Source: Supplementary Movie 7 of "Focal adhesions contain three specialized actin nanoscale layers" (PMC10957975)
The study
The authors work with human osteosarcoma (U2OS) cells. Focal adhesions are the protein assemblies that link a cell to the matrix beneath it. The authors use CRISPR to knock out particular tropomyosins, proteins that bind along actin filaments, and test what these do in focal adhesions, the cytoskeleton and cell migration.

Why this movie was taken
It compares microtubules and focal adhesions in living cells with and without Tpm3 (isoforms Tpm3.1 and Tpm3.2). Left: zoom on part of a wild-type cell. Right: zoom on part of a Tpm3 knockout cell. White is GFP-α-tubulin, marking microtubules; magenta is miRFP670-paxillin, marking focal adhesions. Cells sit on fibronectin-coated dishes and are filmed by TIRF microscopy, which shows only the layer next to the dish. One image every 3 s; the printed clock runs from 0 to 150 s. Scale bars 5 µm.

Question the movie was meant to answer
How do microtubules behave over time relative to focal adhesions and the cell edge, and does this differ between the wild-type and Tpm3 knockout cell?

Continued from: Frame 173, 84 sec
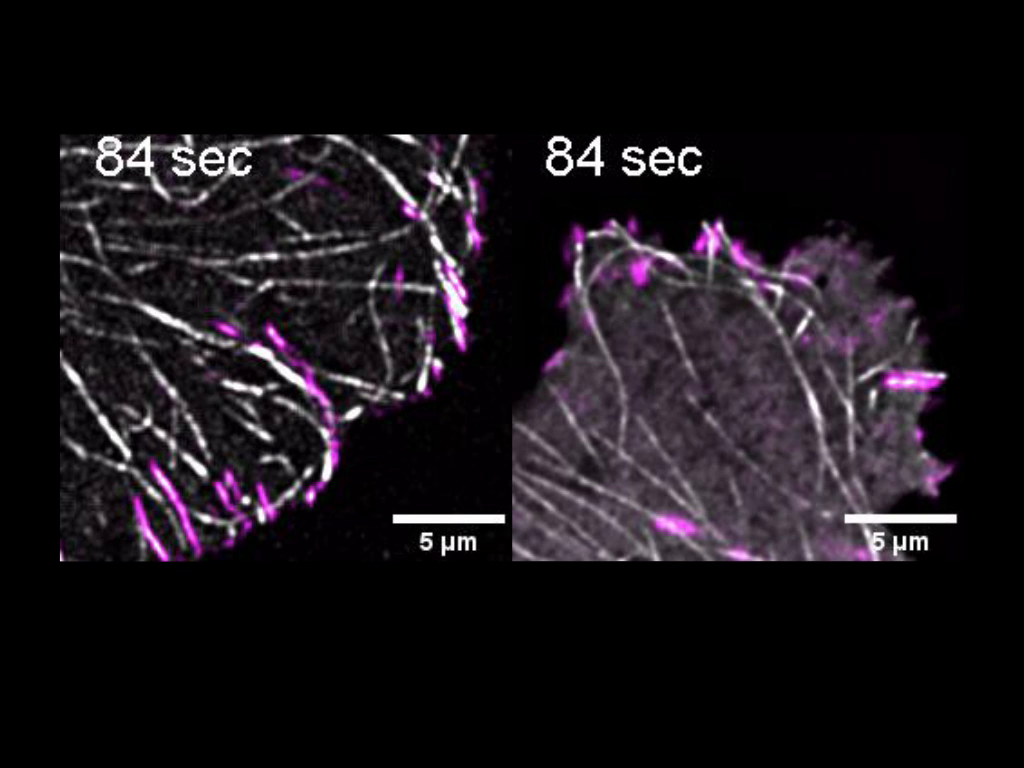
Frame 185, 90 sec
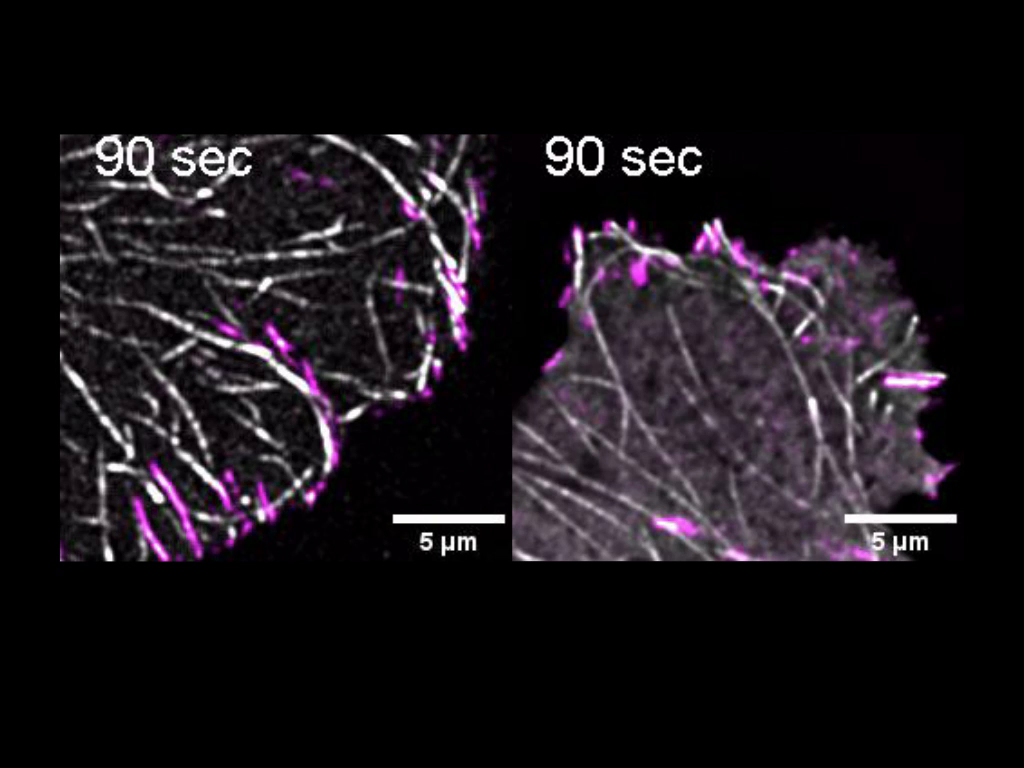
The wild-type cell again swaps the microtubules serving its adhesions while the paxillin patches stay put. The long microtubule leading to the upper adhesion chain loses roughly 3 µm of its middle by 87 s, yet a short piece stays beside the adhesions through 90 s. That is fast for shrinkage from one end, so lifting out of the TIRF layer or breakage is more likely, and the remaining piece may be held near the adhesion. Along the outer margin, about 4 µm of microtubule appears beside elongated adhesions between 87 and 90 s, probably mostly by settling into the layer. The thick bundle's gap closes, supporting partial lifting at 84 s.

In the knockout, a microtubule curls just inside the protruding margin at 87 s and has opened by 90 s, while a short one at the upper-edge adhesions is lost. The filament along the long adhesion and past its outer end has now stayed about 18 s, and tubulin at the upper-left margin thickens beside its adhesions, so association lasting many seconds does not require Tpm3. Small adhesions sharpen at 90 s through refocusing rather than assembly.

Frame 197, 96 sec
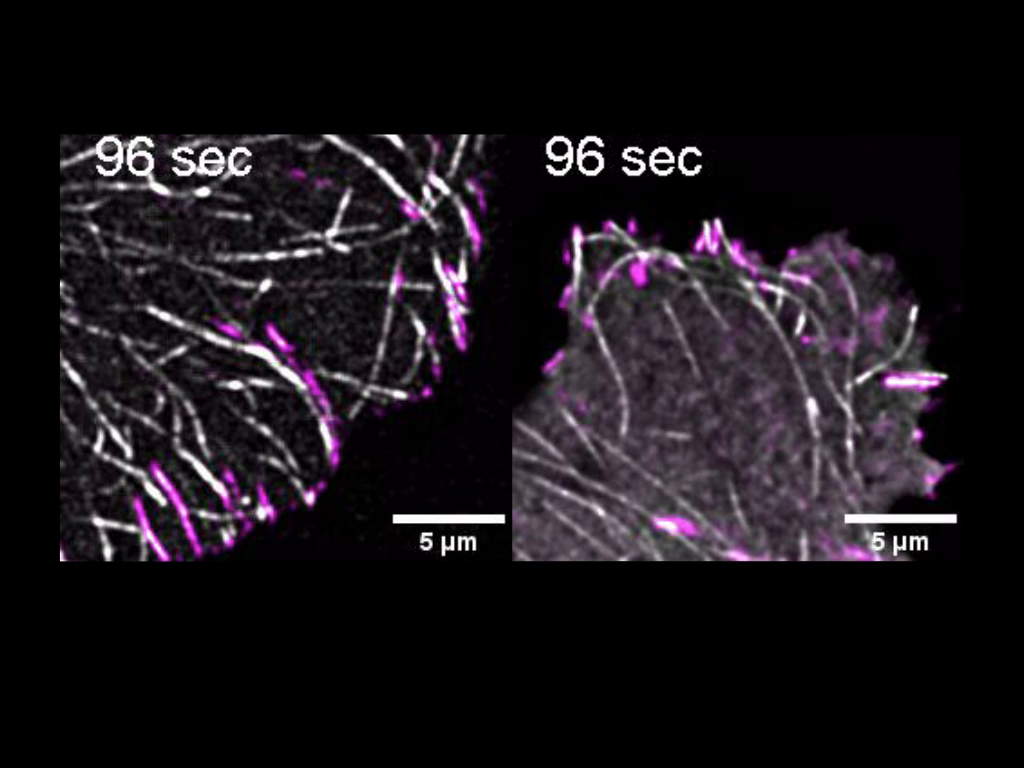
Wild-type microtubules swing sideways onto and away from adhesions, so contacts can change without tip growth. The microtubule spanning the concave margin straightens and pivots: its upper part moves outward nearly 0.8 µm in 6 s until it overlaps an isolated paxillin patch, while its lower end shifts inward. The patch does not move measurably, so motor pulling or release of bending probably contributes more than adhesion sliding. A marginal microtubule does the reverse, peeling inward from small edge adhesions into a bow by 93 s. A long thin microtubule crossing the same patch becomes continuous within 3 s, probably by settling into the TIRF layer. At the lower margin, the edge-following tubulin is gone by 96 s, leaving a microtubule that ends at an edge adhesion.

In the knockout, a long microtubule appears at 96 s, arching deep into the protrusion past small adhesions. Near the long adhesion, separate segments join into a curve toward the margin, while the filament along that adhesion stays in place. Several interior segments fade. Entry into the protrusion therefore continues without Tpm3; lasting capture of a tip remains unproven.

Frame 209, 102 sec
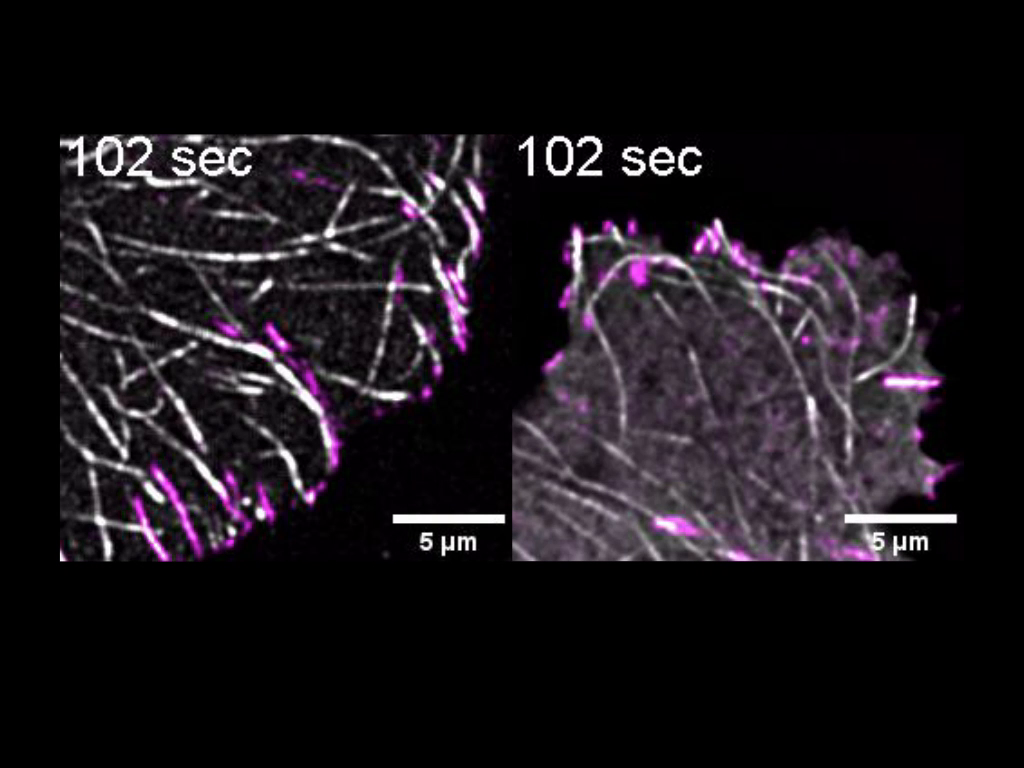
The wild-type cell relaxes several bent microtubules while keeping contacts at its edge, so the shafts stay mobile even when contacts persist. Behind the lower adhesions, a sinuous microtubule partly straightens by 99 s and is a straight rod by 102 s, as expected if compression from motors or actin flow is released; the hooked one nearby stays bent as a U. A thin microtubule becomes continuous to an inner adhesion by 99 s and remains, dimmer, at 102 s, and another reaches the upper adhesions by 102 s. Growth or settling into the TIRF layer could explain both. The microtubule that pivoted onto the isolated paxillin patch still overlaps it.

In the knockout, the loop's inward arm loses about 3 µm at 99 s and regains it by 102 s, too quickly for ordinary regrowth, so it probably lifted and resettled. The arch and the microtubule curving toward the margin both persist in the protrusion. The filament that had lain along the long adhesion and past its outer end since 72 s stays through 99 s and vanishes by 102 s, while the adhesion remains. That association lasted nearly half a minute without Tpm3, and its end did not dissolve the adhesion.

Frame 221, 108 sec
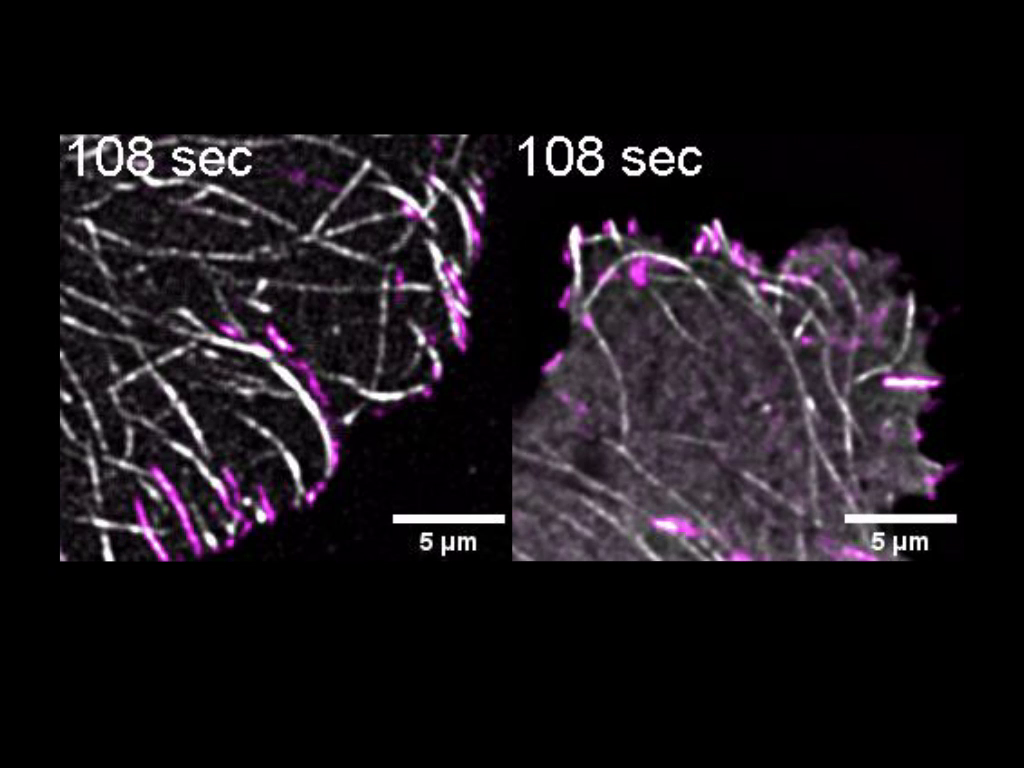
The wild-type cell reverses one microtubule-adhesion contact by moving the shaft. The microtubule spanning the concave margin extends its lower end past the margin-following microtubule by 105 s, then by 108 s stands more upright, with its upper part about half a micrometre inward of the isolated paxillin patch. The patch hardly moves, so the contact seems loose, and sideways forces from motors or actin flow probably outweigh any attachment. Meanwhile the bundle stays along the adhesion chain, but a short branch bends away beside the innermost adhesion, perhaps a bundled microtubule splaying out. A short rod nearby gains a second arm of about 1 µm, by growth, bending or settling into the TIRF layer. The hooked microtubule becomes continuous with the oblique one at 105 s, then its free end fades.

In the knockout, an interior microtubule beneath the loop becomes continuous at 105 s, then loses its lower part by 108 s. The curve toward the margin persists. The loop's arm still bends sharply where it meets a left-edge adhesion, as at 96 s, and thick tubulin still lies beside the adhesions at the upper-left margin, so short-lived contact is not universal without Tpm3.

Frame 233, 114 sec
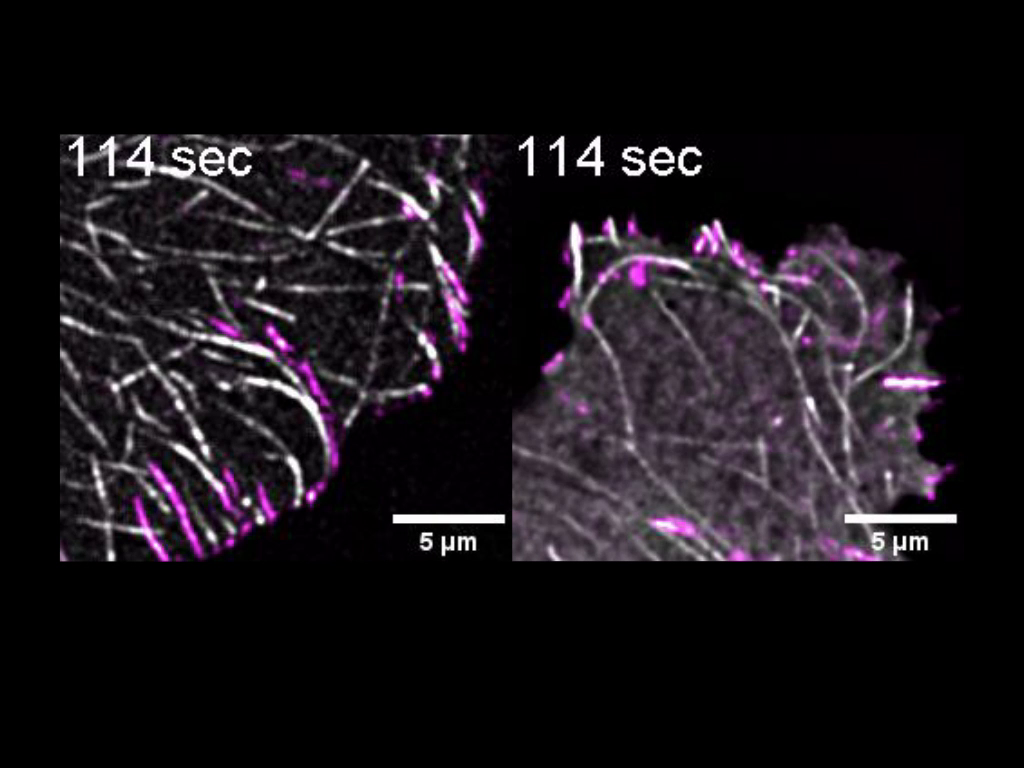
The wild-type adhesion chain keeps its tubulin contact while the microtubules serving it rearrange. The upper part of the bundle thins by 114 s as another curved microtubule becomes bright just inside it and joins it near the outer end. Several micrometres appear at once, so settling into the TIRF layer or splaying of the bundle is likelier than growth. The short arm deeper in lengthens steadily by about 1.2 µm in 6 s, compatible with plus-end growth. The microtubule spanning the concave margin leans back toward the isolated paxillin patch, to within about 0.3 µm of it, again without moving it. Along the upper outer adhesions, tubulin weakens by roughly a fifth but stays beside the paxillin.

In the knockout, a microtubule in the protrusion bows into a wide hook inside the margin, as if bending without firm tip capture. The one curving toward the margin persists and now meets an interior microtubule. Beneath the loop, the missing lower part returns by 114 s, so its loss at 108 s was probably lifting rather than disassembly.

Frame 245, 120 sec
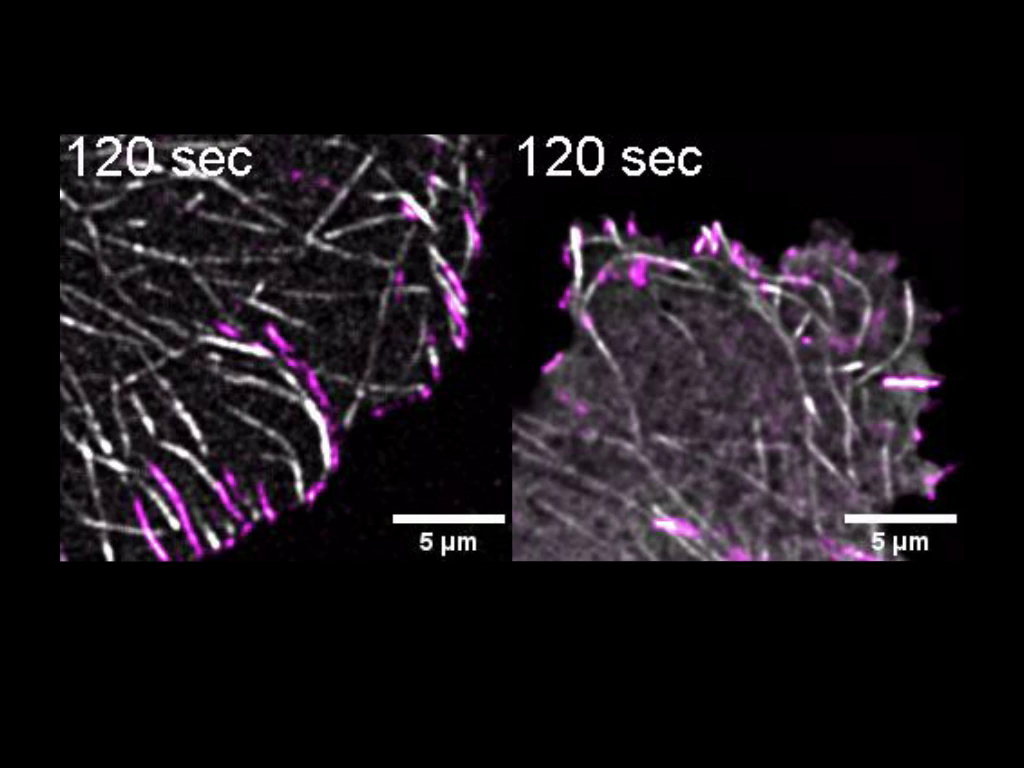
The wild-type cell holds two or more microtubule ends at its adhesion chain while their shafts separate behind it. By 117 s the curved microtubule inside the bundle has split into two diverging strands that still meet at the chain, favouring splaying; by 120 s one strand remains prominent, while the outer stretch beside paxillin stays bright. Farther down, a microtubule running parallel to an elongated lower-edge adhesion becomes longer and continuous, mostly after 117 s, so settling into the TIRF layer probably contributes alongside any growth. The microtubule spanning the concave margin straightens by 120 s without displacing the isolated paxillin patch, consistent with released bending.

In the knockout, the curve toward the margin persists and its tip creeps outward, only about 1 µm since 93 s and some ten times slower than the wild-type tip that crossed the lobe early on, so it grows slowly or is nudged along with the shaft. A short segment lies beside its inner end. The hook in the protrusion remains but changes shape, while a short microtubule near the lower margin lengthens by about 1 µm, compatible with growth. Thick tubulin still lies along the upper-left margin, so loss of Tpm3 does not prevent lasting association with adhesions there.

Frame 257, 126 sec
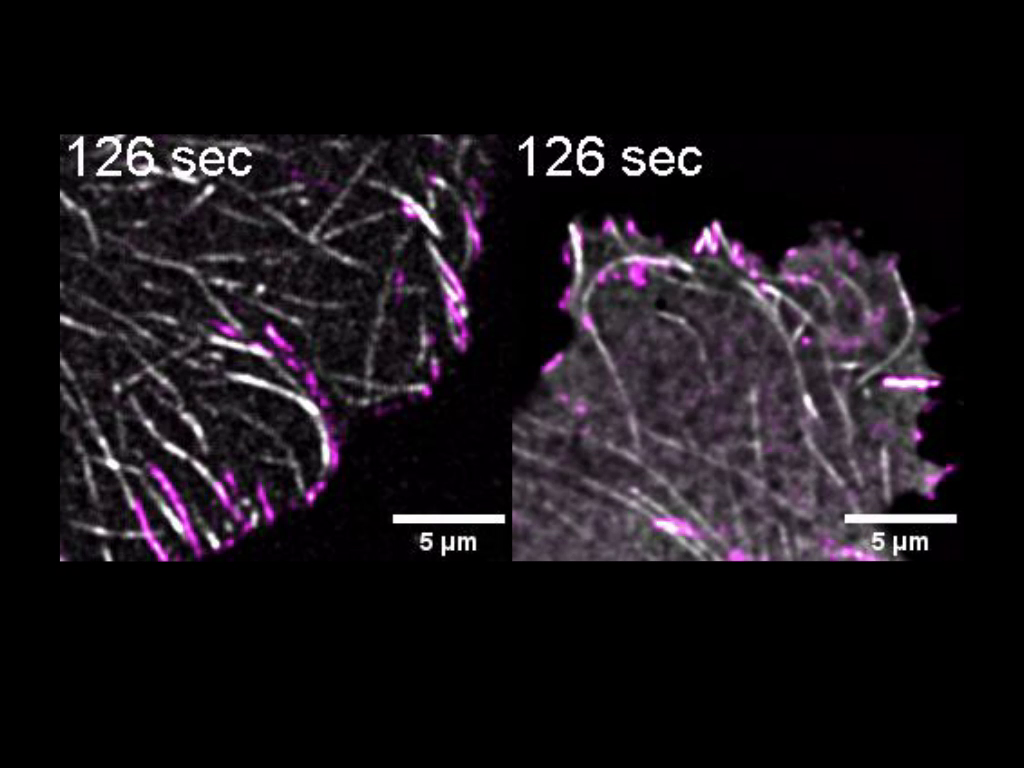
The wild-type cell re-forms continuous microtubule paths to its lower-edge adhesions. By 123 s two separate segments join across a gap of about 1 µm into one microtubule reaching an adhesion, and a long one farther along becomes continuous to its neighbour. Both persist at 126 s. The gaps close quickly and the shafts realign, so settling into the TIRF layer and straightening are likelier than growth alone. Meanwhile the curved microtubule serving the corner adhesion weakens, and the inner strand becomes the clearest one meeting the adhesion chain. At the concave margin, the spanning microtubule stands more upright as its lower end pulls back to the margin-following one, again without moving the isolated paxillin patch.

In the knockout, the microtubule curving toward the margin extends by roughly 1 µm, several times faster than its earlier creep, and its tip bends inward to within about 0.3 µm of a small upper-edge adhesion that was already there. Contact is imminent but not yet shown to be held. The protrusion's hooked microtubule fades, while thick tubulin remains along the upper-left margin.

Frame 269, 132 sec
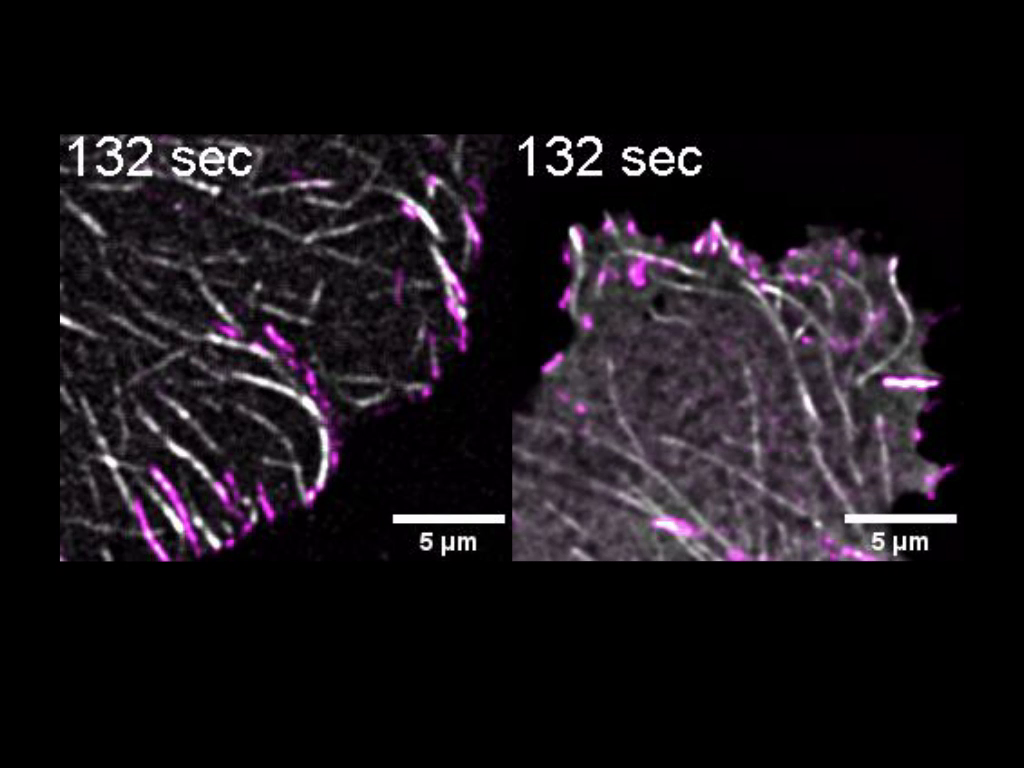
In the knockout, the tip of the microtubule curving toward the margin closes the last few tenths of a micrometre onto the upper-edge adhesion by 129 s and stays there at 132 s, while its shaft bends more. Stopping on a paxillin patch after steady advance suggests capture, or a block by the margin. The long-lived loop changes at the same time. At 129 s its arm still runs down to the left-edge adhesion it had bent around since 96 s, but by 132 s the arm is a short, dim stub shifted inward and the interior shaft below loses roughly 2 µm of its upper part. Detachment, breakage or lifting out of the TIRF layer could each do this. The arch itself persists over the inner side of the protrusion. A short microtubule nearby shrinks or lifts.

In the wild-type cell, the microtubule spanning the concave margin fades, leaving the isolated paxillin patch in place. The curved corner microtubule extends along its edge adhesion by 132 s, and the shaft leading to the inner adhesion dims, then returns, so adhesion contact continues through turnover.

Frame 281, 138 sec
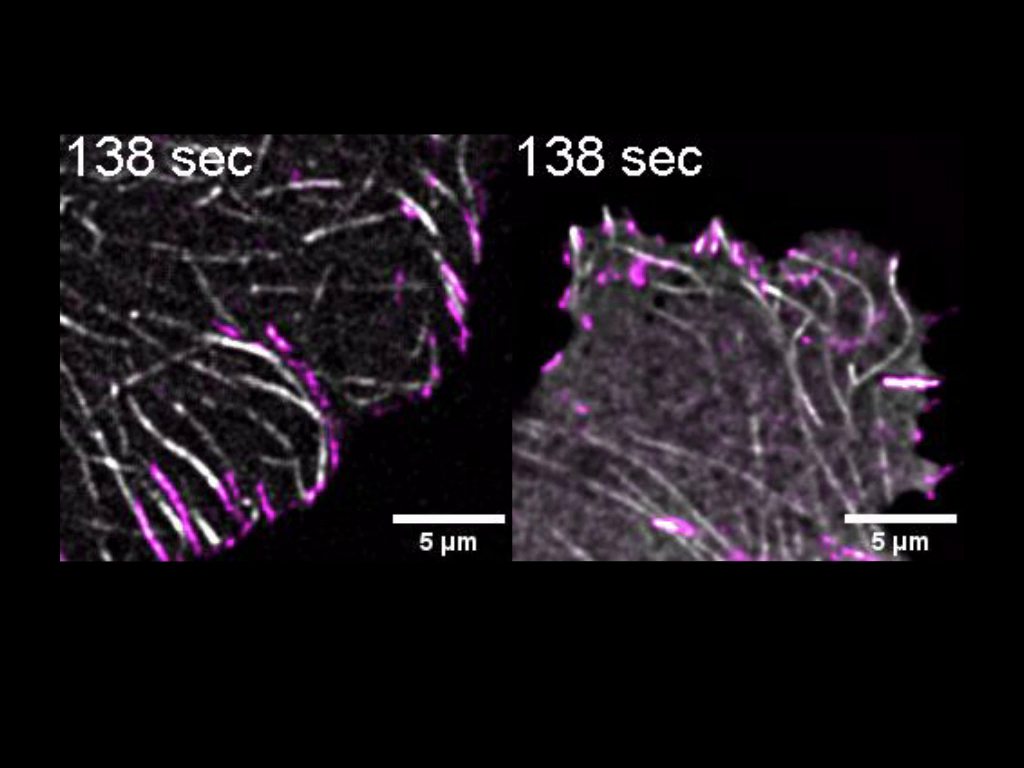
The wild-type cell extends its track along the adhesion chain. The bundle at the upper end of the chain lengthens along the inner side of the paxillin patches until, by 138 s, it meets the curved corner microtubule. Roughly 3 µm in 6 s is fast for growth alone, so settling into the TIRF layer probably contributes. Lower down, two aligned segments become one smoothly bowed microtubule leading to an edge adhesion, while its thinner neighbour loses part of its shaft but keeps a piece at the corner. Farther up, a long, straight microtubule appears by 138 s across the isolated paxillin patch, again too quickly for ordinary growth.

In the knockout, the loop's arch is replaced by 135 s with a straighter shaft running to the small adhesions of the upper-left edge, and a microtubule from the left edge curls into a hook that is gone by 138 s. One microtubule may have straightened, or the arch may have lifted as another became visible. The microtubule ending at the upper-edge adhesion stays there, now for about 12 s near it, so contact without Tpm3 can outlast some wild-type contacts. Its inner end gains a sharp, upturned bend near the long adhesion, through buckling, growth or overlap with another microtubule.

